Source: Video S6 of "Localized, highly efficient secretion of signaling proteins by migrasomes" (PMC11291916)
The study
The authors work with cultured L929 mouse cells on fibronectin-coated dishes. Migrasomes are large vesicular structures that form on retraction fibers, the thin membrane tethers at the trailing edge of a migrating cell. The authors study how secretory carriers and their cargo relate to these structures.

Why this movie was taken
It compares cells under two conditions. All cells stably express GFP-Rab8a (yellow; Rab8a is a marker of secretory carriers, typically of the constitutive pathway) and Tspan4-BFP (T4-BFP, cyan; used to show migrasomes and retraction fibers). Top row: untreated control. Bottom row: 10 µM GLPG0187, a broad-spectrum integrin receptor antagonist used to inhibit migration. Left column: GFP-Rab8a alone; right column: GFP-Rab8a merged with T4-BFP. Live time-lapse imaging, one frame every 10 min; the printed clock (HH:MM) runs from 00:00 to 03:40. Scale bars 20 µm.

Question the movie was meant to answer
How is the Rab8a signal distributed within the cell over time, and does this differ between control and GLPG0187-treated cells?

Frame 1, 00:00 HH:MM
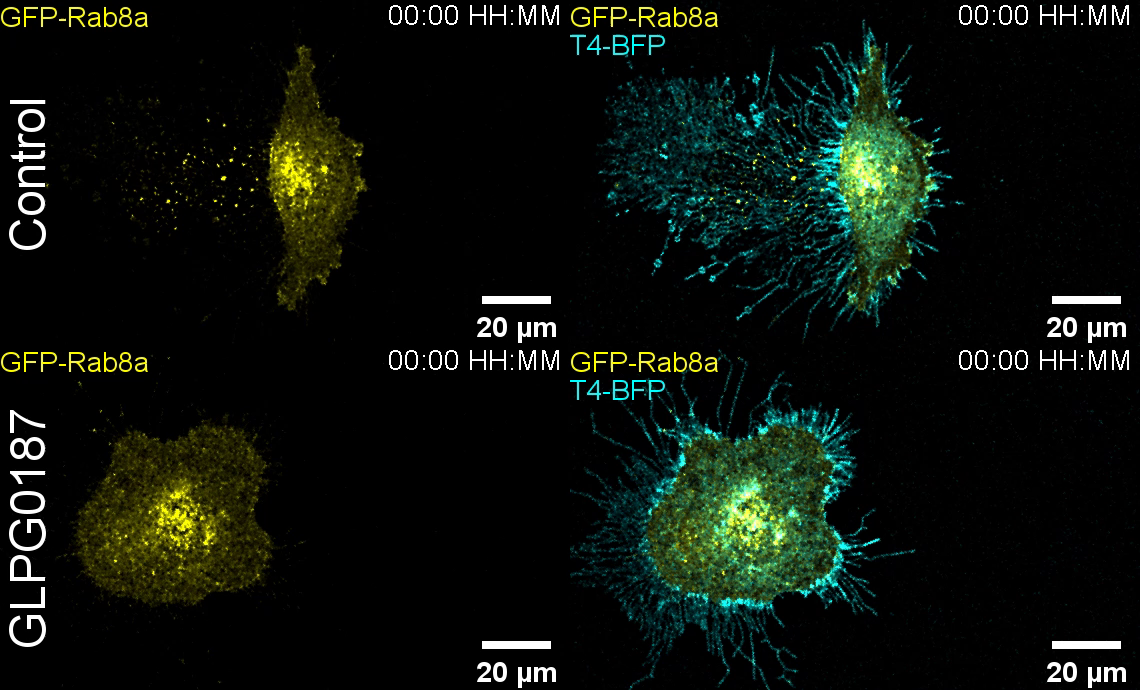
In these fibroblasts, Rab8a, a small GTPase, marks post-Golgi carriers that motors move along microtubules and actin toward sites of exocytosis. As a cell crawls, integrins grip fibronectin at the front and release at the rear. Membrane still anchored behind is drawn into retraction fibers, on which tetraspanin-4-rich domains swell into migrasomes. The experiment asks whether carrier distribution depends on migration, by blocking integrins with GLPG0187.

The control cell is already polarised: it lies broadside to its path, with a ruffled front and a wide field of T4-positive fibers behind, some carrying ring-like swellings that are probably migrasomes. Its brightest Rab8a cluster sits in the rear half of the body, facing that field, and Rab8a puncta are scattered among the fibers, so Rab8a-positive material has apparently already been left behind the cell. Whether those puncta lie inside migrasomes is not resolved here.

The GLPG0187 cell is broadly spread with no clear front. It keeps fibers around most of its edge, longer on one side, perhaps from earlier movement or from partial retraction. Its Rab8a clusters near the cell centre, probably around the Golgi and recycling compartment, with very few puncta outside. A single frame cannot show whether either pattern persists.

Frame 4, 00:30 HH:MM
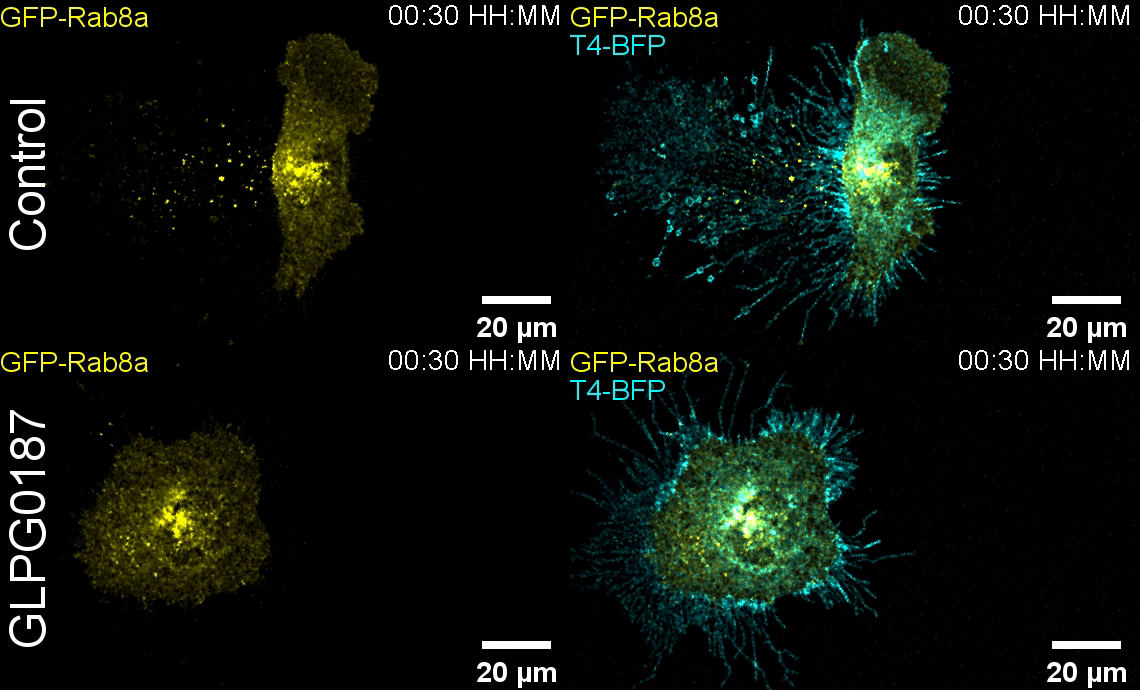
The control cell is rebuilding its front while its rear holds almost still. Protrusion first advances along the lower front, then, between 00:20 and 00:30, the narrow upper end opens into a broad lamella, probably by Arp2/3-driven actin assembly. This thin new lamella carries only diffuse Rab8a and little T4, as expected where organelles are excluded. The bright Rab8a cluster does not follow it; it tightens but stays against the fiber-bearing rear, so carrier position is not simply tracking the newest protrusion.

Behind the cell, the brightest Rab8a puncta keep their places, which fits material held on the substrate or in anchored fibers rather than carriers in transit. Several T4 rings on the fibers look clearer, perhaps because migrasomes are still swelling.

The GLPG0187 cell does not travel, but it is slowly drawing in: its edge retreats by 1–2 µm on several sides and its spread area falls by roughly 8%, probably because blocked integrins hold the margin less firmly. The withdrawing margin bares short T4-positive fibers, while the older fibers stay put. Its Rab8a looks more compact at the cell centre, without a bias toward any edge, though part of the nuclear outline is now coming into the imaged plane, so some of that change may be optical.

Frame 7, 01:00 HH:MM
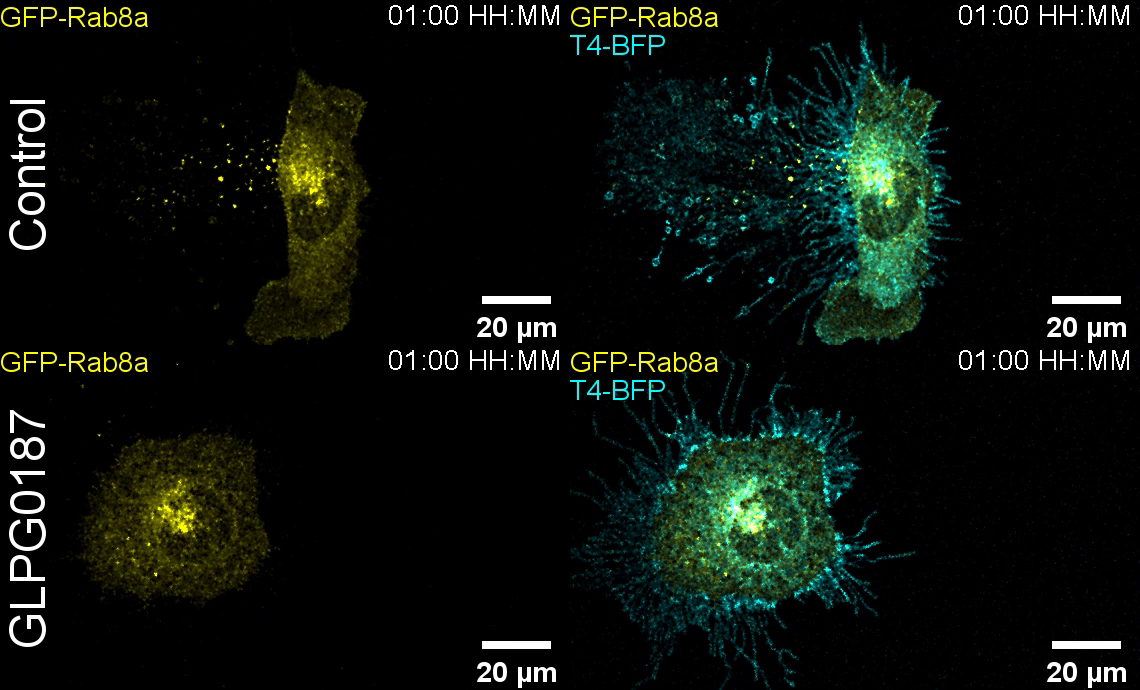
The control cell is searching for direction rather than advancing: its lamella keeps collapsing and re-forming elsewhere. The upper lamella from the last interval proves short-lived. It shrinks to a thin tip by 00:40, then protrusion moves to small front lobes, to a broad lower-front lamella at 00:50, and to the lower end by 01:00. Such turnover probably reflects shifting Rac-driven actin assembly whose adhesions fail to mature. T4-positive fibers along the front mark where membrane has pulled back.

Rab8a puncta briefly appear in the front lobes at 00:40, perhaps carriers or ruffle-derived vesicles, but the main cluster stays on the rear side even as the nucleus shifts toward the lower end. The rear edge creeps forward only about 1 µm, and bright puncta now lie just outside it among the fiber bases. They may have been left there by retraction or transported into the fibers.

The GLPG0187 cell opens no new lamella and keeps a compact central Rab8a cluster. Its margin goes on retreating slowly, losing about another 5% of its spread area, so in this cell retraction continues without compensating protrusion. The bared margin carries T4 fibers but gains no Rab8a puncta.

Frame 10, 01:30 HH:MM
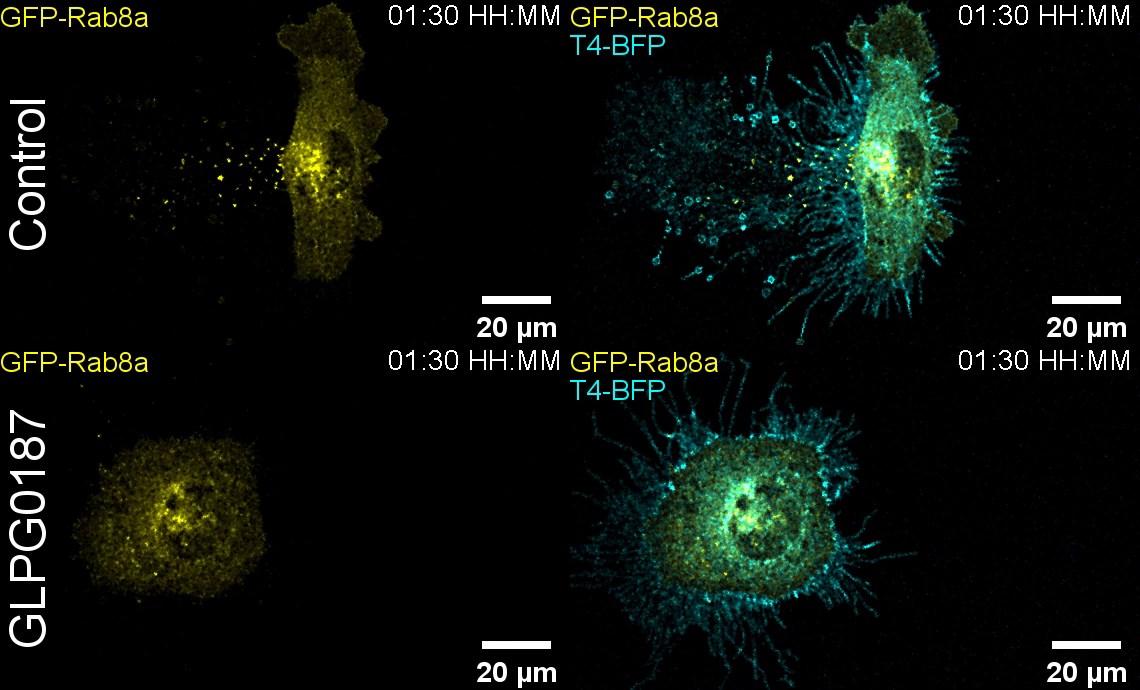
The control cell keeps relocating its protrusion while its rear stays committed to one side. The lower lamella withdraws by 01:10, leaving T4-bright spots and then fibers around that end. Protrusion moves to the lower front, to the upper front by 01:20, and to the upper tip plus small front lobes by 01:30. A few bright Rab8a puncta again appear in the upper lamella at 01:20 and are gone ten minutes later, so anterior Rab8a is transient, perhaps on ruffle-derived vesicles.

The nucleus now lies toward the front, with the main Rab8a cluster behind it. As the rear edge advances another 2 µm, more puncta crowd the fiber bases, consistent with retraction leaving Rab8a-positive material behind or carriers entering fibers. Several T4 rings look rounder, consistent with migrasome growth. About a quarter of the puncta lie on or beside a bright T4 spot, more than chance would give, but most do not.

The GLPG0187 cell stays in place but draws in further, now covering about 18% less area than at 00:00. Its central Rab8a opens around dark spaces that lie within the emerging nuclear outline, so they are probably nucleus seen between Rab8a-rich membranes rather than vacuoles. The cell may be thickening as it contracts, or the imaged plane may have risen. Puncta still do not accumulate outside.

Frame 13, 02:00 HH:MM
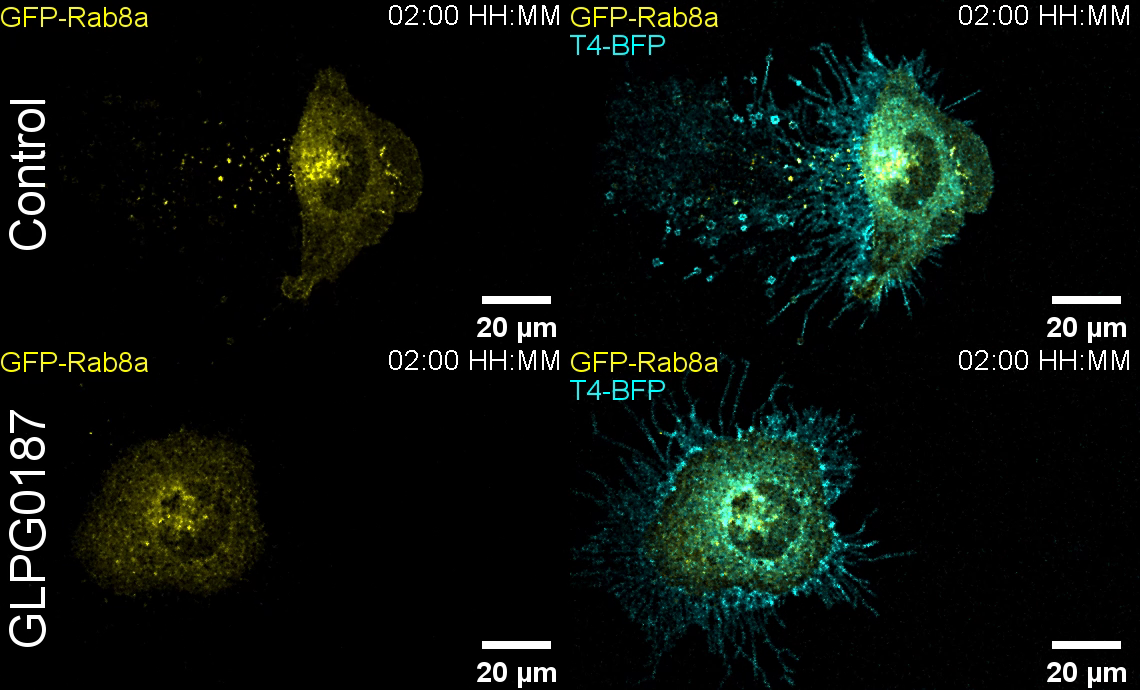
The control cell switches fronts about every ten minutes while its rear keeps its identity and begins to move faster. The upper tip withdraws by 01:40 as a broad lamella opens across the front. That one is replaced by a large lamella at the lower end at 01:50, which in turn collapses to a small remnant by 02:00 as a rounded central lobe protrudes. Fibers bared along the front at 01:50 show that retraction tethers also form where protrusions fail.

The main Rab8a cluster stays between nucleus and rear edge throughout, so its bias probably follows the stable polarity axis. At 02:00, however, several bright, elongated Rab8a structures line the base of the new lobe, more than in earlier lobes. They may be tubular carriers or internalised membrane; in HeLa cells, Rab8-positive tubules form by endocytosis at protruding edges (PMC5358338). The rear edge advances about 3 µm, its largest step so far, while most puncta among the fibers hold position, consistent with immobilised material.

The GLPG0187 cell is now nearly stationary, its early contraction having slowed. Its Rab8a lies loosely over one side of the nucleus, whose dark area shows through the cluster, with almost no puncta outside.

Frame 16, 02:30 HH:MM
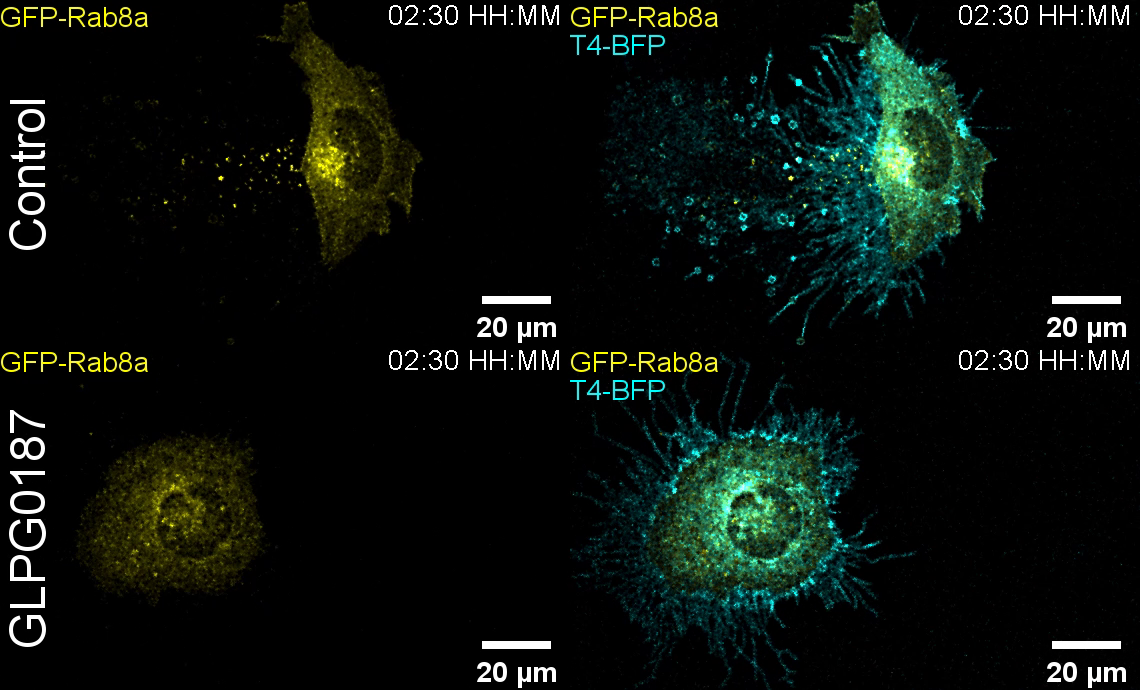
The control cell keeps moving its rear forward while its front still fails to settle. The rounded central lobe is gone by 02:10, replaced by a broad upper lamella. By 02:20 the cell has a large upper lobe and a smaller front lobe; by 02:30 the upper one is a narrow tip and the front one has collapsed, leaving a T4-bright patch and a thin fiber, as a ruffled lobe opens beside it. One of the elongated Rab8a structures outlasts its lobe, lying close to the front margin at 02:10, but it too is gone by 02:20, so they did not mark a lasting shift in carrier targeting.

The rear edge advances about 3.5 µm, probably through myosin-driven contraction and adhesion release. The main Rab8a cluster moves with it between nucleus and rear. Puncta now extend through the newly exposed fiber bases while older ones hold position, favouring deposition during retraction, though transport into fibers remains possible. Some T4 swellings on the fibers also brighten strongly, consistent with growing migrasomes.

The GLPG0187 cell stays put. Its central Rab8a becomes fainter and more diffuse as the nuclear outline becomes complete, so carrier dispersal and a change in the imaged plane are both possible; there is no bias toward any edge.

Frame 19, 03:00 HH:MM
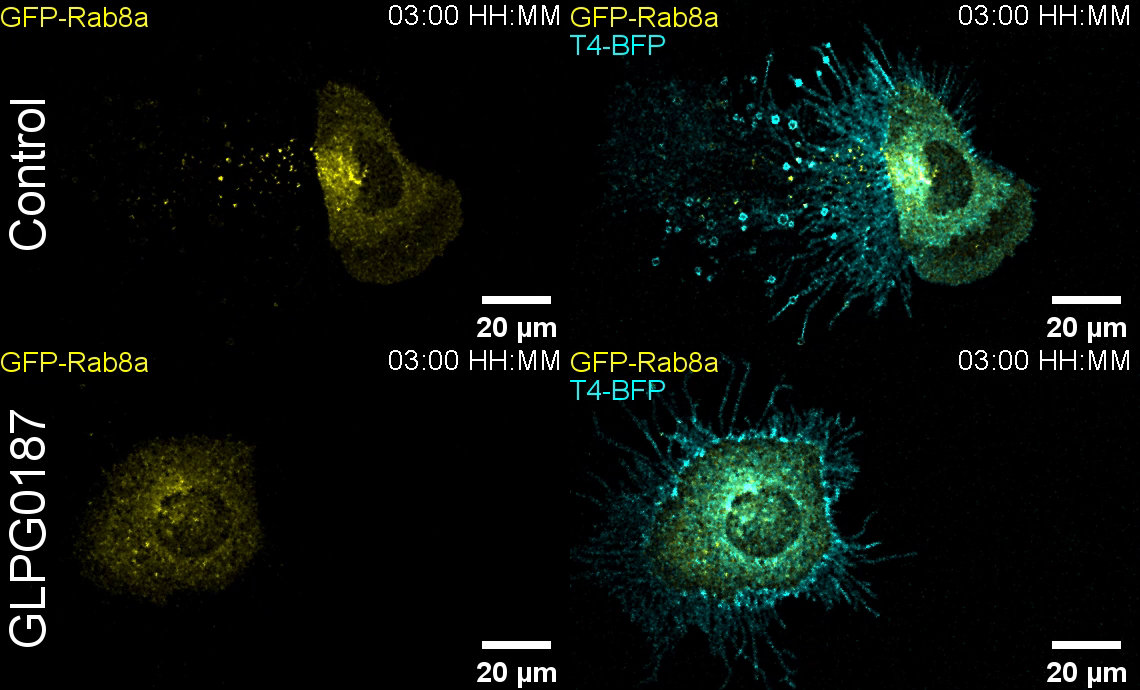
The control cell concentrates its protrusion at one end while its rear follows. The upper lobe broadens again by 02:50 as a second opens at the lower front. By 03:00 the upper one has collapsed, baring short T4-positive fibers, and the lower one is a large, smooth fan, probably driven by branched actin growth. A T4-poor zone behind its rim suggests thin, organelle-free cytoplasm.

In the last ten minutes the nucleus shifts several micrometres toward this fan, but the main Rab8a cluster stays on its rear side and spreads to the rear margin, where a bright punctum now sits. Carrier bias therefore remains opposite the largest protrusion. The rear edge advances about 4 µm over the half hour, as fast as in the previous one, although the front has changed repeatedly. Older puncta and migrasome-like rings keep their places, so they appear anchored.

The GLPG0187 cell stays spread and fiber-fringed. Its Rab8a is drawn into a small patch beside the nucleus but is no more concentrated overall than at 02:30, and scattered puncta remain inside the cell rather than accumulating among its fibers.

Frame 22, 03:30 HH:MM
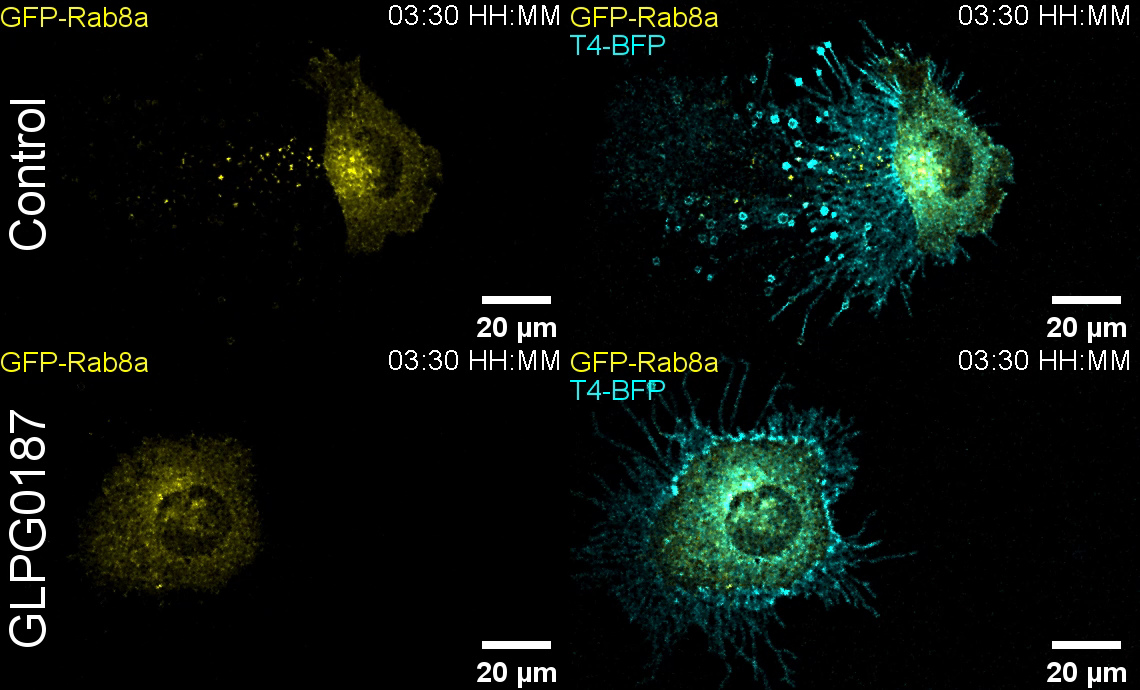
The control cell loses the broad lower fan just as it lost earlier fronts, while its rear keeps retracting. By 03:10 the fan has broken into smaller front lobes, and its rear corner has crumpled into a patch rich in T4 and Rab8a. This is probably folded or internalised membrane, since it is gone ten minutes later. Protrusion then swings to the upper end at 03:20, and by 03:30 that lobe has shrunk to a ragged tip, leaving only small front lobes.

The rear edge advances about 3 µm, and the main Rab8a cluster moves with it, still behind the nucleus. The bright punctum that sat on the rear margin at 03:00 stays within about half a micrometre of that place in every frame while the margin passes it, and by 03:30 lies nearly 4 µm outside the cell among the fiber bases. That punctum was therefore left behind by retraction rather than carried outward, although other puncta may still be transported into fibers. Several T4 swellings near the rear brighten markedly, as expected of growing migrasomes.

The GLPG0187 cell barely changes: its Rab8a stays beside the nucleus and in scattered internal puncta, with almost none among its fibers.

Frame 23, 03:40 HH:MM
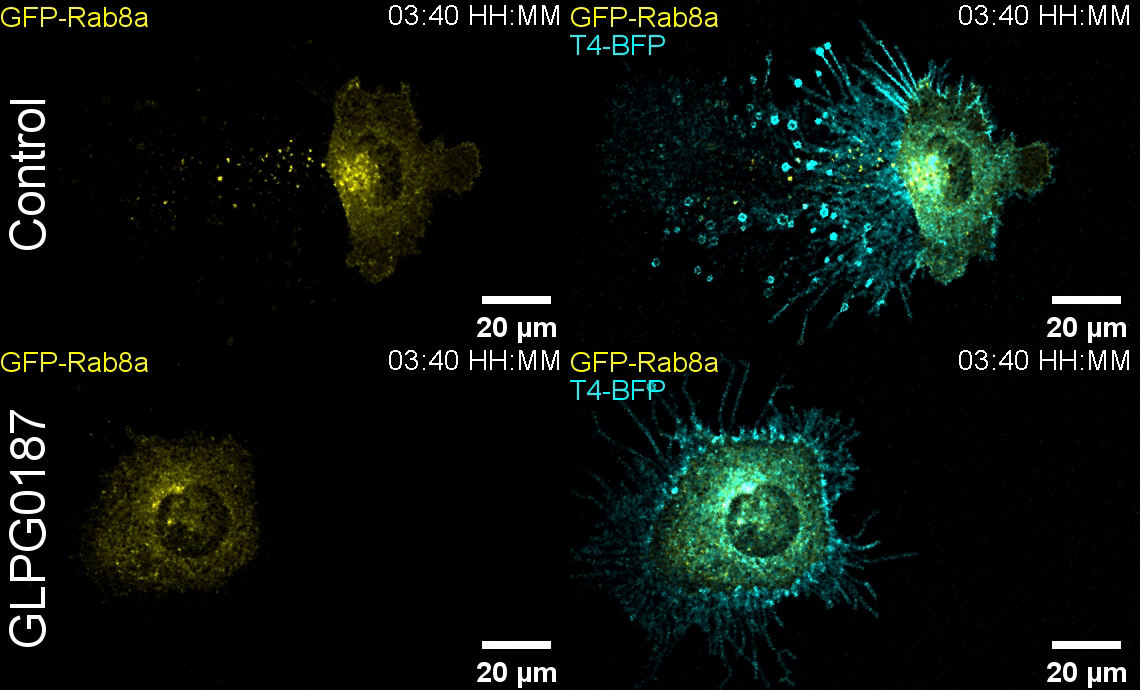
The control cell ends as it began, testing new fronts while its secretory pole faces the rear. A rounded lobe pushes about 12 µm from the mid-front and the lower end also advances, probably through local actin assembly. Meanwhile the ragged upper tip withdraws, exposing straight T4-rich fibers. The central lobe carries diffuse Rab8a and little T4, whereas the main Rab8a cluster stays between nucleus and rear, directly opposite. The rear edge moves only 1–2 µm, and the puncta among the fibers hold position, supporting retention there.

The GLPG0187 cell keeps its perinuclear Rab8a, slightly more distinct now, with almost no puncta outside despite abundant fibers. Fibers alone are therefore insufficient for Rab8a accumulation outside the cell body.

Over the movie, rearward Rab8a bias and trailing puncta accompany migration. With one cell per condition, and integrin block also altering adhesion signalling, the movie cannot show that movement itself is the cause, or that carriers fuse at the rear or inside migrasomes.

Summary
A crawling fibroblast protrudes with actin, retracts with myosin, and draws anchored membrane into T4-rich retraction fibers on which migrasomes swell. Its carriers follow the cell's polarity.

The control cell's front never settled. Lamellae opened and collapsed roughly every ten minutes, including a rounded lobe at 02:00, a broad fan at 03:00 and another lobe at 03:40. Its rear advanced about 18 µm in total, only about 4 µm in the first 90 minutes and then about 7 µm per hour. The main Rab8a cluster stayed behind the nucleus throughout. Rab8a puncta persisted among the fibers, some in fixed places for hours, and new ones appeared at freshly exposed fiber bases. One was followed from 03:00 to 03:40: it held still while the rear margin passed it. T4 swellings near the cell brightened and became more numerous, especially from 02:00 to 03:40, consistent with migrasome growth.

The GLPG0187 cell did not travel, but its spread area shrank by about a quarter, mostly before 01:30, and the retreating margin bared T4 fibers. Its Rab8a was central at 00:00, compact at 01:00, loosely arranged over the emerging nuclear outline at 02:00, and weaker beside the nucleus by 03:00–03:40. Almost none appeared outside. Rab8a signal also dimmed over time in both cells, and the nucleus came into view in both, so bleaching and a changing imaged plane contribute.

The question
In the control cell, Rab8a concentrates between nucleus and rear edge throughout, whichever front is active, and puncta trail behind among the fibers. Frames 01:00, 02:00, 03:00 and 03:40 show this best. In the GLPG0187 cell, Rab8a stays central or beside the nucleus, with scattered internal puncta, no bias toward an edge and almost none among its fibers. The territory the control cell vacated held about 16 puncta at the end; the roughly 580 µm² bared by the GLPG0187 cell held none. Edge withdrawal that leaves fibers was thus not enough to leave Rab8a behind in that cell. The distributions clearly differ between these two cells.

The movie answers the question only partly in general terms: there is one cell per condition, no pre-drug sequence, and integrin block also alters adhesion and shape. It does not show carrier fusion, cargo release, or clear entry into migrasomes. Other work reports that myosin-5a directs carriers to the rear and along fiber actin into migrasomes (PMC12408842).

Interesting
The control cell's Rab8a puncta form a narrow trail directly behind its cluster, while many T4 rings flank it (02:00–03:40). From 02:00 about a third of the puncta lie on or beside a bright T4 spot, well above chance; most do not. Some swellings grew where a Rab8a punctum already lay, and there Rab8a could fade as T4 rose; others grew with no detectable Rab8a. Carriers may exit at a restricted rear site, and Rab8a may leave migrasomes after carriers fuse, though bleaching also dims it. The pattern is clear, the meaning uncertain. Three-dimensional super-resolution imaging with a membrane dye and a secreted cargo would test this.

Elongated Rab8a structures briefly line the base of a front lobe at 02:00. They could be recycling tubules or endocytic tubules of the kind Rab8 marks at cell edges (PMC5358338). I am confident they are present, not of their identity. Fast imaging with dextran uptake and an exocytosis reporter would separate these.

The oldest T4-positive fiber field fades while swellings nearer the cell brighten. The GLPG0187 cell's stationary fibers also lose about 40% of their signal, mostly in the first half hour, so bleaching or focus explains at least part of the fading, but not the brightening. Membrane and T4 may flow into growing migrasomes. Photoactivating T4 on fibers, with bleaching controls and a second membrane marker, would test this.

